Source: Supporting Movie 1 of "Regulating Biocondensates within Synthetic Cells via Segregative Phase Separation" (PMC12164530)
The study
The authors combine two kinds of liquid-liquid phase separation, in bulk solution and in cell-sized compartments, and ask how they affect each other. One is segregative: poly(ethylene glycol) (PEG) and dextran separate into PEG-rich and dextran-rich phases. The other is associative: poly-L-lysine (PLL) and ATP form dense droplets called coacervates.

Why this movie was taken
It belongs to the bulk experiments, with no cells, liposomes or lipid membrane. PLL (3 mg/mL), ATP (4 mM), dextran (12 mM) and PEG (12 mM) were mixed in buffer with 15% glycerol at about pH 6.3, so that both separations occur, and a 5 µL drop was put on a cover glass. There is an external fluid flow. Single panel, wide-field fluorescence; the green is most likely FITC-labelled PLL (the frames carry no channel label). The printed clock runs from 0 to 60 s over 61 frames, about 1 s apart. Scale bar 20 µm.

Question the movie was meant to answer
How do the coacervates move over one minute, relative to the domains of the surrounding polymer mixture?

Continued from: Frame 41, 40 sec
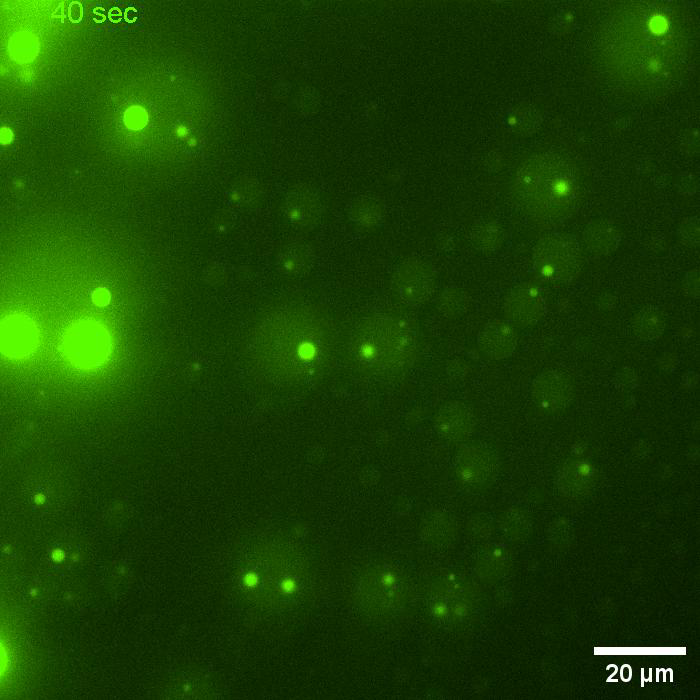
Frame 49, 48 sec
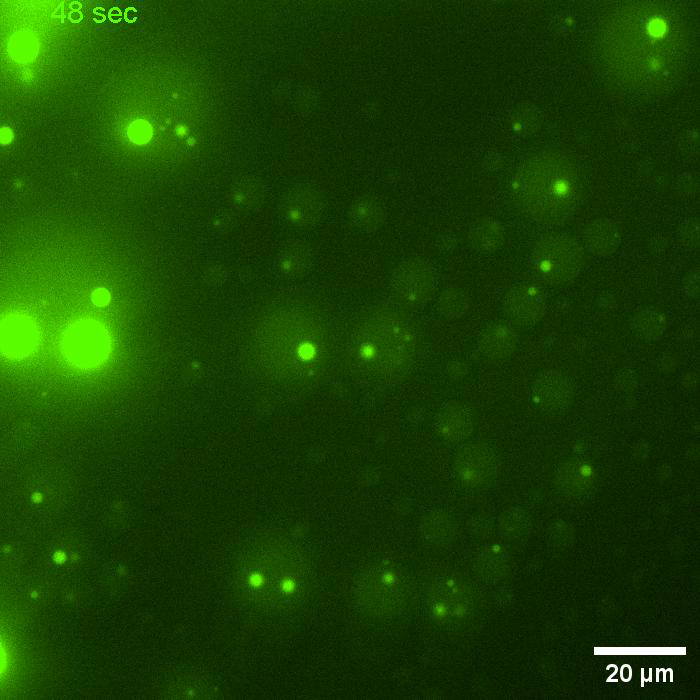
Circulation still runs both cells of the upper left domain at once, but at different speeds. The large coacervate turns from the interior and descends the left flank counterclockwise, about 3 µm, starting another lap roughly 15 s after its last descent. Ahead of it, tiny coacervates round the lower margin and turn up-left through the interior. One of them took about 15 s since its previous pass, so the tiny and the large share this cell's timing, and drag on the large body is not the main reason for its slow lap. Across the domain, another tiny one goes right and down, then heads back inward, completing most of a clockwise loop in about 8 s. The two cells therefore differ, perhaps in path length. A faint glow is appearing at the left of the large coacervate, possibly another coacervate out of focus.

In the lower left-of-center domain, the mobile coacervate again swings within about 5.5 µm of its fixed partner, then retreats to 7 µm. A repeatable orbit that never reaches its neighbour keeps liquid droplets apart despite sharing a domain.

The central large coacervate stays fixed, now for about 24 s. The domains hold position, apart from a slow leftward creep of the upper left one, and I see no clear fusion or escape.

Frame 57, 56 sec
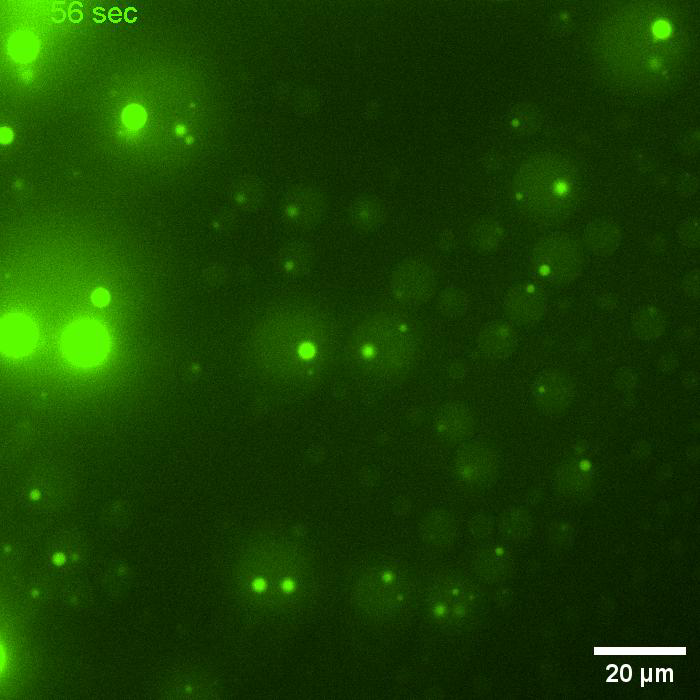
A second, blurred coacervate has joined the large one in the upper left domain. The glow that began at its left side about 8 s ago has brightened and moved beneath it, so the two now look like a teardrop. A body out of focus, probably at another height, seems to travel with it, but there is no sign yet that they have fused. The pair keeps the slow orbit: the large coacervate pauses about 2 s at the foot of its left-flank descent, then rises about 3.5 µm up-left through the interior, as it did 15–16 s earlier. The domain's two cells show where they divide: a tiny pair rises through the interior, then turns left toward the far flank, while another tiny coacervate goes right and down the opposite margin.

In the domain below the top right one, the small coacervate returns to the left rim, about 2.5 µm beyond its position 8 s ago, so this orbit takes about 7 s. The mobile coacervate in the lower left-of-center domain again approaches its partner to about 5.7 µm, then recedes without touching. The central large coacervate stays fixed, now for about 32 s. I see no clear escape or completed fusion.

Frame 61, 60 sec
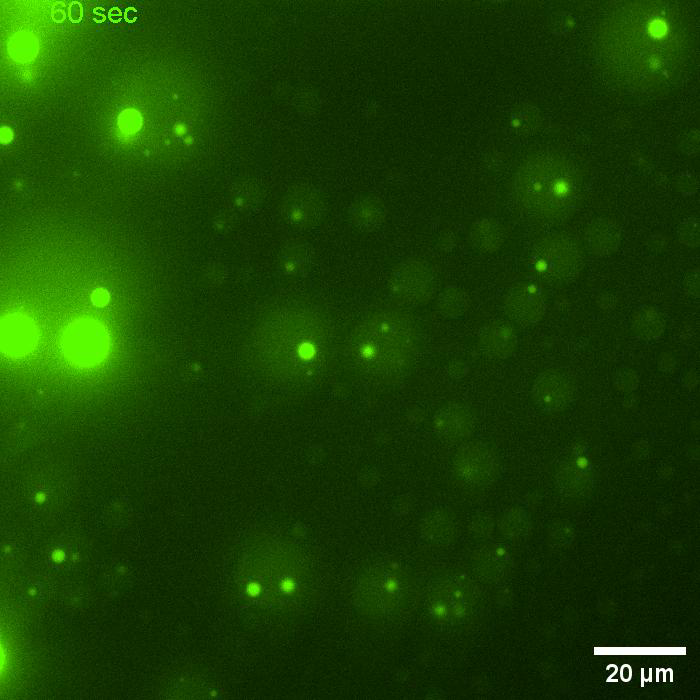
The external flow is still driving circulation at the end of the minute. In the upper left domain, two tiny coacervates round the lower left margin and head back inward, one travelling about 10 µm. Meanwhile the large coacervate moves only about 1 µm as it begins another left-flank descent, roughly on its 15 s schedule. The blurred body stays against its lower left side, so the two remain close companions, not clearly fused. On the right margin of the domain beside the central one, a tiny coacervate turns inward past its fixed companion.

Toward the lower right, a coacervate nearly closes a clockwise loop only about 2 µm across in 4 s, supporting the idea that tighter orbits take less time. In a lower domain, a small coacervate passes left and over a larger one, again circling it without fusing.

The central large coacervate has stayed fixed for about 36 s, probably fused to an anchored neighbour. Over the minute, most mobile coacervates recirculate inside nearly stationary domains without clear escape. Interfacial confinement probably keeps them there, with only three probable fusions, the last completed by about 30 s.

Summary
PLL and ATP condense into coacervates inside larger, probably dextran-rich domains, formed by phase separation from PEG. External flow probably drags each soft domain boundary, setting liquid inside into paired, counter-rotating cells, as seen inside droplets held still in a flow of another liquid [PMC6125365]. From the first 2 s, coacervates ride along the margins one way and return through the interior the other way. The large central coacervate lapped in about 8 s, twice, then at 22–23 s met a faint resident coacervate and stayed fixed from about 24 s to the end. In the domain below the top right one, a small coacervate kept circling every 6–7 s, while its large companion made one clockwise loop and stopped at about 11 s. The large upper left coacervate took about 14–16 s per lap throughout. Lap time rises with domain width. Circulation brought coacervates together, but most passed or circled each other without fusing. Probable fusions came near 8 s in the top right domain, near 12 s in a small lower right one, and by about 30 s in the central one. From about 48 s a blurred body accompanied the large upper left coacervate, without clear fusion.

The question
Most mobile coacervates circulate inside their domains. They follow the margin one way and return through the interior the other way, while the domains stay nearly in place. Over the minute I saw no clear crossing between domains. The movie answers the question clearly for motion and confinement: frames 0–12 s show the paths, 12–23 s the repeated laps, and 60 s the same domains still holding their coacervates. It only partly explains the cause. Neither the liquid nor the domain interface is labelled, so boundary-driven flow and interfacial confinement are inferred. Some coacervates stay fixed, so movement is not universal.

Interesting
1. The central coacervate was probably captured by a neighbour. It touched a faint, fixed body at 22–23 s, the pair kept a teardrop outline until 29 s, and by 30 s it was round, about 3.9 µm across against at most 3.8 µm before. A faint body kept moving past it, so the local liquid had not stopped. Confidence is moderate to high for capture and moderate for fusion, because overlap in depth could hide the second body. Confocal z-stacks and PLL-repellent glass would test this.

2. Wider domains circulate more slowly: laps take about 4–5 s in domains 8–10 µm wide, 6–7 s at 13 µm, 8–10 s at 14–15 µm and about 14 s in the widest measured, near 20 µm. In that widest domain a tiny coacervate in the same cell needs 12–15 s, so path length and local flow matter more than coacervate size. Confidence is high for the trend in these ten domains, lower for the cause. Tracer beads and a controlled flow rate would help.

3. The whole upper left domain creeps about 2 µm, mostly leftward, over the minute, carrying its "stationary" pair, and the largest coacervate at the left creeps about 1.5 µm up-left. Most other domains move by less than 0.5 µm, which argues against stage drift. The creep opposes the margin flow, so slow spreading or domain movement is possible. Confidence is high for the creep, low for its cause.

4. Repeated close passes rarely cause fusion. Circulation may keep neighbours on separate orbits or at different heights, slowing coarsening. Confidence is moderate. Compare fusion rates in 3D with flow on and off.

